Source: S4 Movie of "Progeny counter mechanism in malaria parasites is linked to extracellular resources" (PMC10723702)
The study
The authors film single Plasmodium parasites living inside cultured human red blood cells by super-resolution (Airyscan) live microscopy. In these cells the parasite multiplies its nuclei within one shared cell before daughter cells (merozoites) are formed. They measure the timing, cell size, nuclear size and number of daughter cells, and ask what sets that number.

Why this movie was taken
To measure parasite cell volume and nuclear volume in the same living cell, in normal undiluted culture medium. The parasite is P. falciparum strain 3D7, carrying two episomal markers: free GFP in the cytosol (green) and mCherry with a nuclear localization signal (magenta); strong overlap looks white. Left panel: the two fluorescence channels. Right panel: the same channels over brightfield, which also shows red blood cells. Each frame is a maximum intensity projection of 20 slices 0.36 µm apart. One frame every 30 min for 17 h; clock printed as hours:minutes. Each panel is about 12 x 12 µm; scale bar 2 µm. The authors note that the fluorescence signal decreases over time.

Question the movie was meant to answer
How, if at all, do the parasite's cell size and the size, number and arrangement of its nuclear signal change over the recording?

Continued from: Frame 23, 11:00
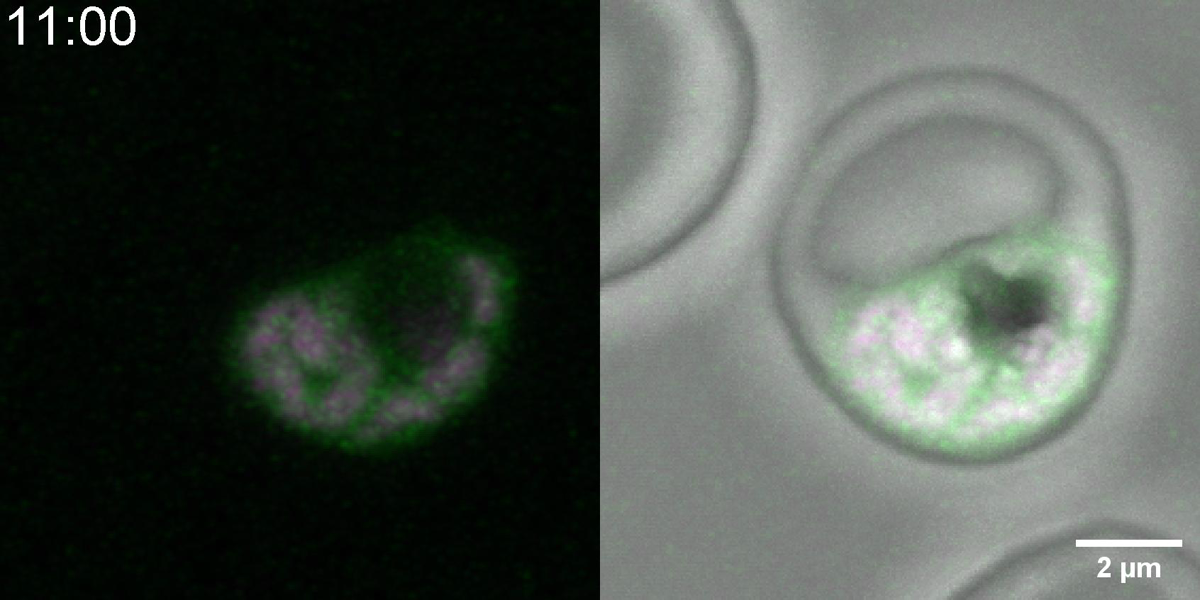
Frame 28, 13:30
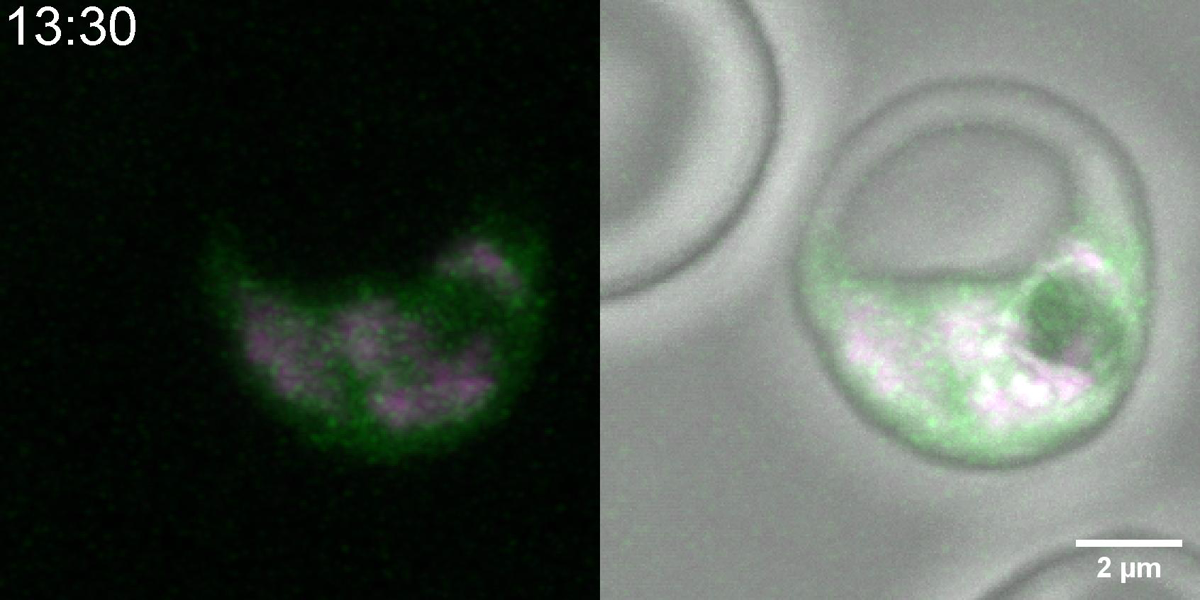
The parasite is spreading through its host and very probably growing, while its nuclei still share one cytoplasm. Its GFP-filled span widens stepwise from about 5.8 µm at 11:00 to 6.4 µm at 12:30 and 6.6 µm at 13:30, almost the red cell's full width, and its projected area rises by about a sixth, to nearly 23 µm². This resumes a clear enlargement after the slow growth of the previous hours, but the half-moon also becomes a crescent with two horns curving around the pale host region, so flattening or turning could add to it.

One nuclear body sits alone in the horn beyond the food vacuole from 12:30 onward. A thin, elongated nuclear body at the opposite edge at 11:30 and 12:00 may have been dividing, but it cannot be followed afterward. The others merge into three or so masses, each probably containing several nuclei; fading signal prevents a count, so further division is unproven.

The haemozoin goes from irregular to a rounder, paler disc pushed toward the host's edge, through turning or pigment repacking. No merozoite outlines are visible.

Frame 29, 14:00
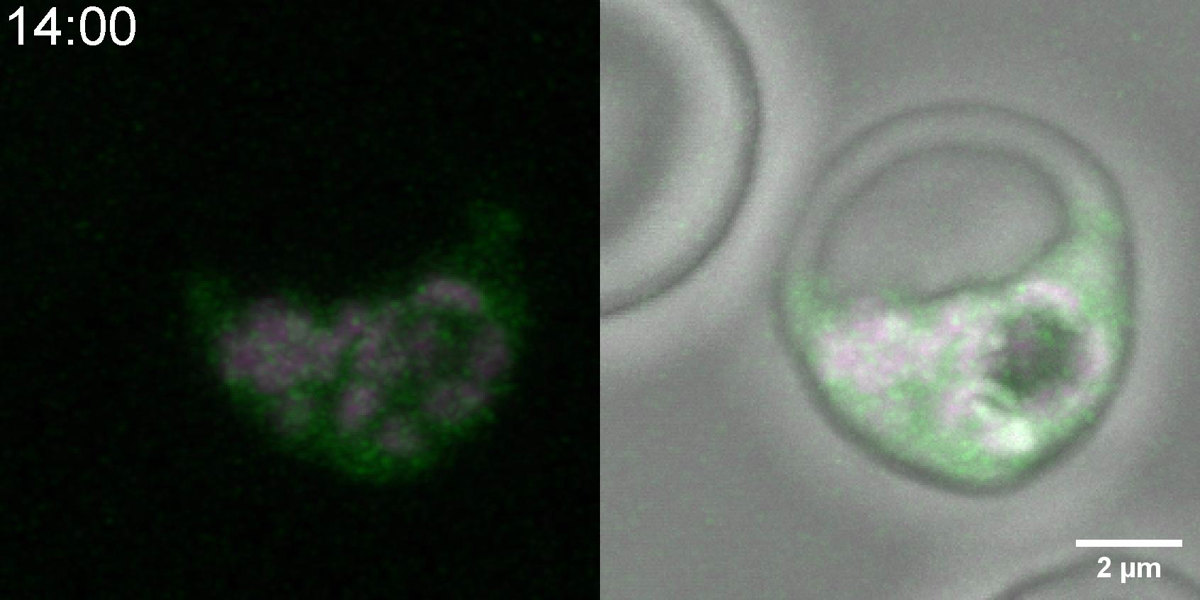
The parasite now very probably holds at least eight nuclei, still within one shared cytoplasm. The broad masses of 13:30 resolve into smaller bodies. Around five, most about 0.7-0.9 µm across, encircle the food vacuole and the cytoplasm below it, while a lobed cluster about 2 µm wide at the far side probably contains several more. This supports further division since the six-nucleus stage and a continuing fall in nuclear size. However, the masses at 13:30 were already likely to be composite, so the change may be nuclei separating or turning into view rather than a burst of division in 30 min.

The nucleus beyond the vacuole now forms a short arc against its edge, leaving the adjoining cytoplasmic horn mostly free of nuclear signal. The haemozoin looks darker and more irregular, probably through turning.

The cell spans about 6.3 µm, slightly less than before, so the enlargement has not visibly continued. Nuclei appear more evenly spaced, as might precede merozoite formation, but no membrane partitions are visible.

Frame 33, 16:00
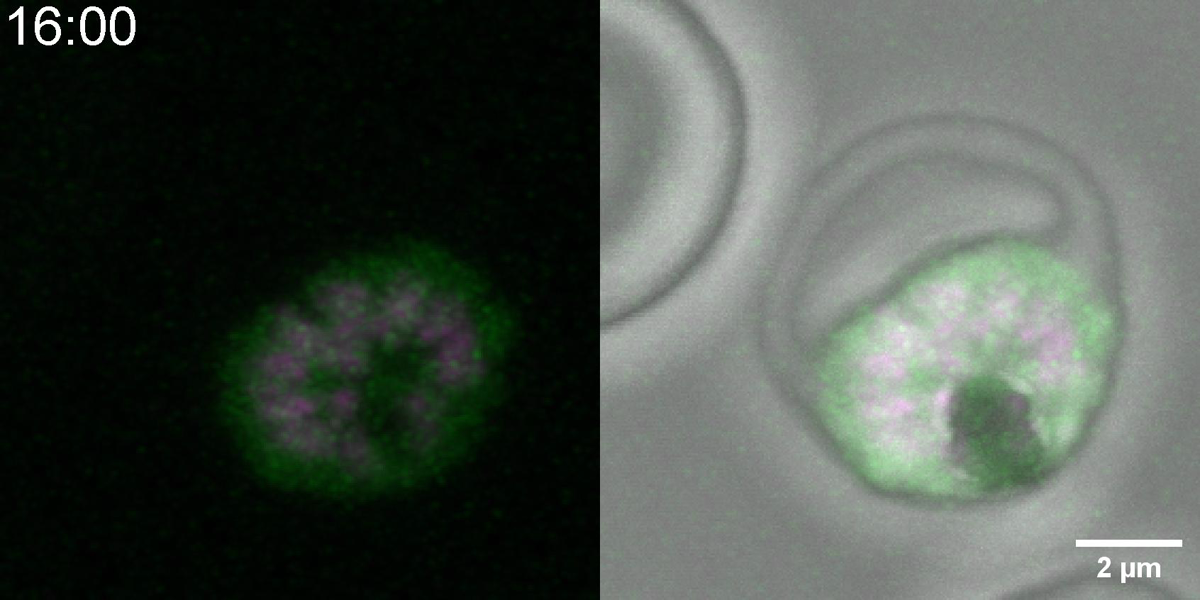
The parasite rounds up from a spread crescent into a compact ovoid, now very probably as a late schizont with its nuclei spaced around the food vacuole. At 14:30 roughly fifteen or more small nuclear bodies, most about 0.6-0.8 µm across, ring the vacuole or lie over it, and one sits in the far horn. This strengthens the case for division well beyond eight, with smaller nuclei. By 15:00 both horns have largely drawn in, and by 16:00 the cell measures about 6.1 by 4.8 µm. Its projected area, near 23 µm², is about what it was as a crescent at 14:00, so the cell has changed shape without visibly gaining or losing size; net growth seems to have ended.

From 15:30 the nuclei sit inside a GFP-filled outer rim and the haemozoin is a dense clump near the host's edge. In other work, merozoites bud outward around the nuclei and pinch off from a residual body that holds the food vacuole (PMC7302870), and this arrangement fits the approach to that step. Notches between some nuclei by 16:00 are suggestive, but the GFP remains continuous in projection, so partition is unproven. Fading and overlap prevent a final count.

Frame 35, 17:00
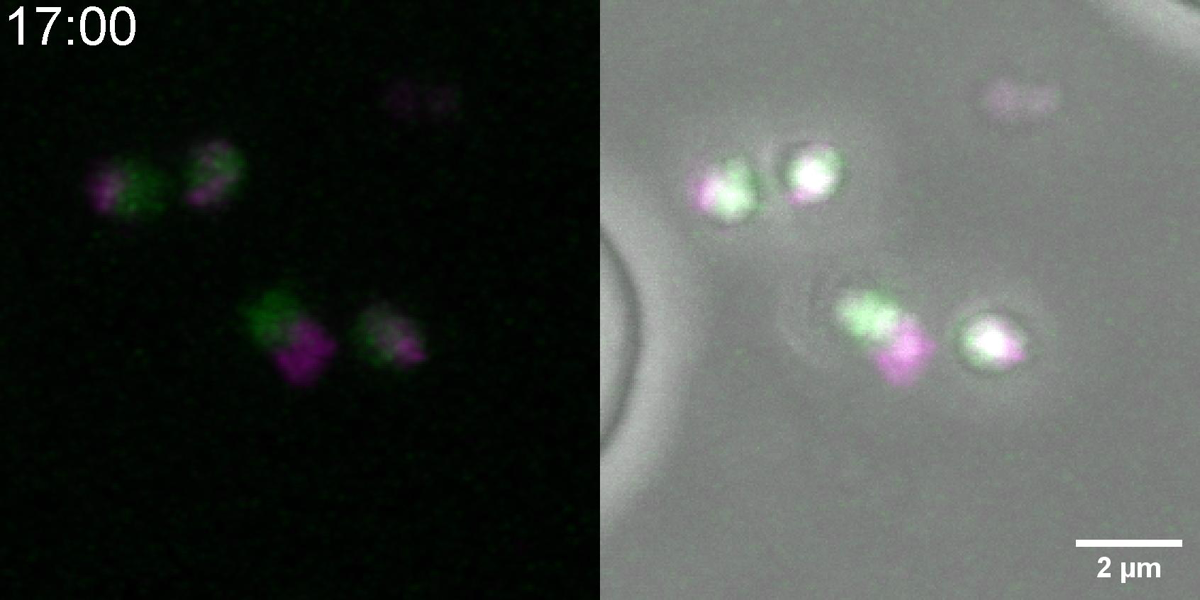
The parasite has finished its cycle inside this host: the schizont has divided into merozoites and egressed. At 16:30 it is still within the red cell, and the nuclear signal on its upper side now forms broad wedges divided by narrow radial clefts that converge beside the compact haemozoin. That rosette is the best sign of segmentation here, since budding merozoites are cone-shaped with their bases toward the cell's interior (PMC7302870), though GFP shows only shallow dips and no complete partitions. By 17:00 the schizont, host outline and pigment clump are gone from this field, leaving four separate GFP-containing bodies, each about 1.25 µm across, with mCherry in or beside each, as expected for single-nucleus merozoites.

The rupture falls between frames. In other work, a protease cascade started by SUB1 breaks down the vacuole and red cell membranes (PMC10128010), with SUB1 released only minutes before egress (PMC4024747).

The mCherry often sits to one side of the GFP. One mCherry-only body lies about 0.7 µm from a body with almost only GFP, so the two are probably one merozoite that moved between channel exposures. An eccentric nucleus could explain smaller offsets. A faint mCherry pair nearby may be one or two more merozoites passing through. Far fewer bodies remain than the roughly fifteen nuclei seen earlier, so the others probably dispersed, and this frame cannot give the final merozoite number.

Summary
The parasite grows on host haemoglobin inside a red blood cell and multiplies its nuclei in one shared cytoplasm, then divides into merozoites. From 00:00 to 04:00 it keeps one nucleus beside the haemozoin-filled food vacuole while cell and nucleus enlarge. Two nuclei are separate by 04:30. One becomes a dumbbell at 06:30 and has split by 07:00. Its sister becomes a dumbbell at 07:30 and has split by 08:00, giving four or five nuclei by 08:30, so division is asynchronous. At least six are present by 09:30, probably eight or more by 14:00, and roughly fifteen or more are distinguishable at 14:30. Between 11:00 and 13:30 the parasite spreads into a crescent across its host, then rounds up by 16:00 with small nuclei around compact haemozoin. At 16:30 the red cell is still intact, and radial clefts divide part of the nuclear signal into wedges, probably merozoites being segmented. By 17:00 the host is gone and about four free merozoites remain in the field, so merozoite formation and egress were completed, although the frames resolve neither complete partitions nor the rupture.

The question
The movie answers this partly. Nuclear number clearly rises, from one (00:00) to two (04:30), four or five (08:30), at least six (09:30) and roughly fifteen or more (14:30). Individual nuclei become smaller, from about 2 µm across at 03:30 to about 1 µm at 09:30 and 0.6-0.8 µm at 14:30, although fading may exaggerate the later decrease. They change from one body beside the food vacuole to many distributed around it, and finally to separate merozoites (17:00).

The cell's projected area grows about threefold, from 7 µm² at 00:00 to nearly 23 µm² at 13:30. It rises gradually at first, steeply between 04:00 and 05:30 (when reorientation probably adds to it), slowly while the nuclei go from two to about six, and again between 11:00 and 13:30. It then stays roughly level while the cell rounds up. The combined projected nuclear area also rises about threefold, so many smaller nuclei together occupy more of the view than the single large one did. Growth is very likely, but turning, flattening, fading and overlap affect these areas, so projections cannot give cell volume, total nuclear volume or the final merozoite number.

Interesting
First, one spot in the waist of the first dumbbell nucleus (06:30) is the richest in mCherry in that nucleus, but the second dumbbell (07:30) shows no such focus. Nucleolar material caught in the bridge could explain the first case, or it may be chance. A nucleolar marker with a live microtubule dye, imaged every minute or two in many nuclei, would tell whether it recurs.

Second, sister nuclei reach the dumbbell stage and split about an hour apart. In other work, competition for a limited pool of replication proteins fits such asynchrony better than independent nuclear clocks (PMC13408688). The lag here is clear, though 30 min sampling makes it approximate, and this movie cannot show its cause. A replication sensor such as labelled PCNA1, tracked in 3D across many parasites, could show whether the lag begins at DNA replication.

Third, the crescent retracts and rounds up between 14:00 and 16:00, with little change in projected area. In other work, the vacuole also rounds up without swelling as an early step of egress (PMC11731718), but that occurs only minutes before rupture, whereas this change starts more than two hours before the host is lost. Segmentation is therefore the likelier partner, with rotation possibly contributing. I am moderately sure the shape change is real. Membrane and vacuole markers in 3D, with PKG inhibition to block egress, would show whether this rounding is independent of the egress trigger.

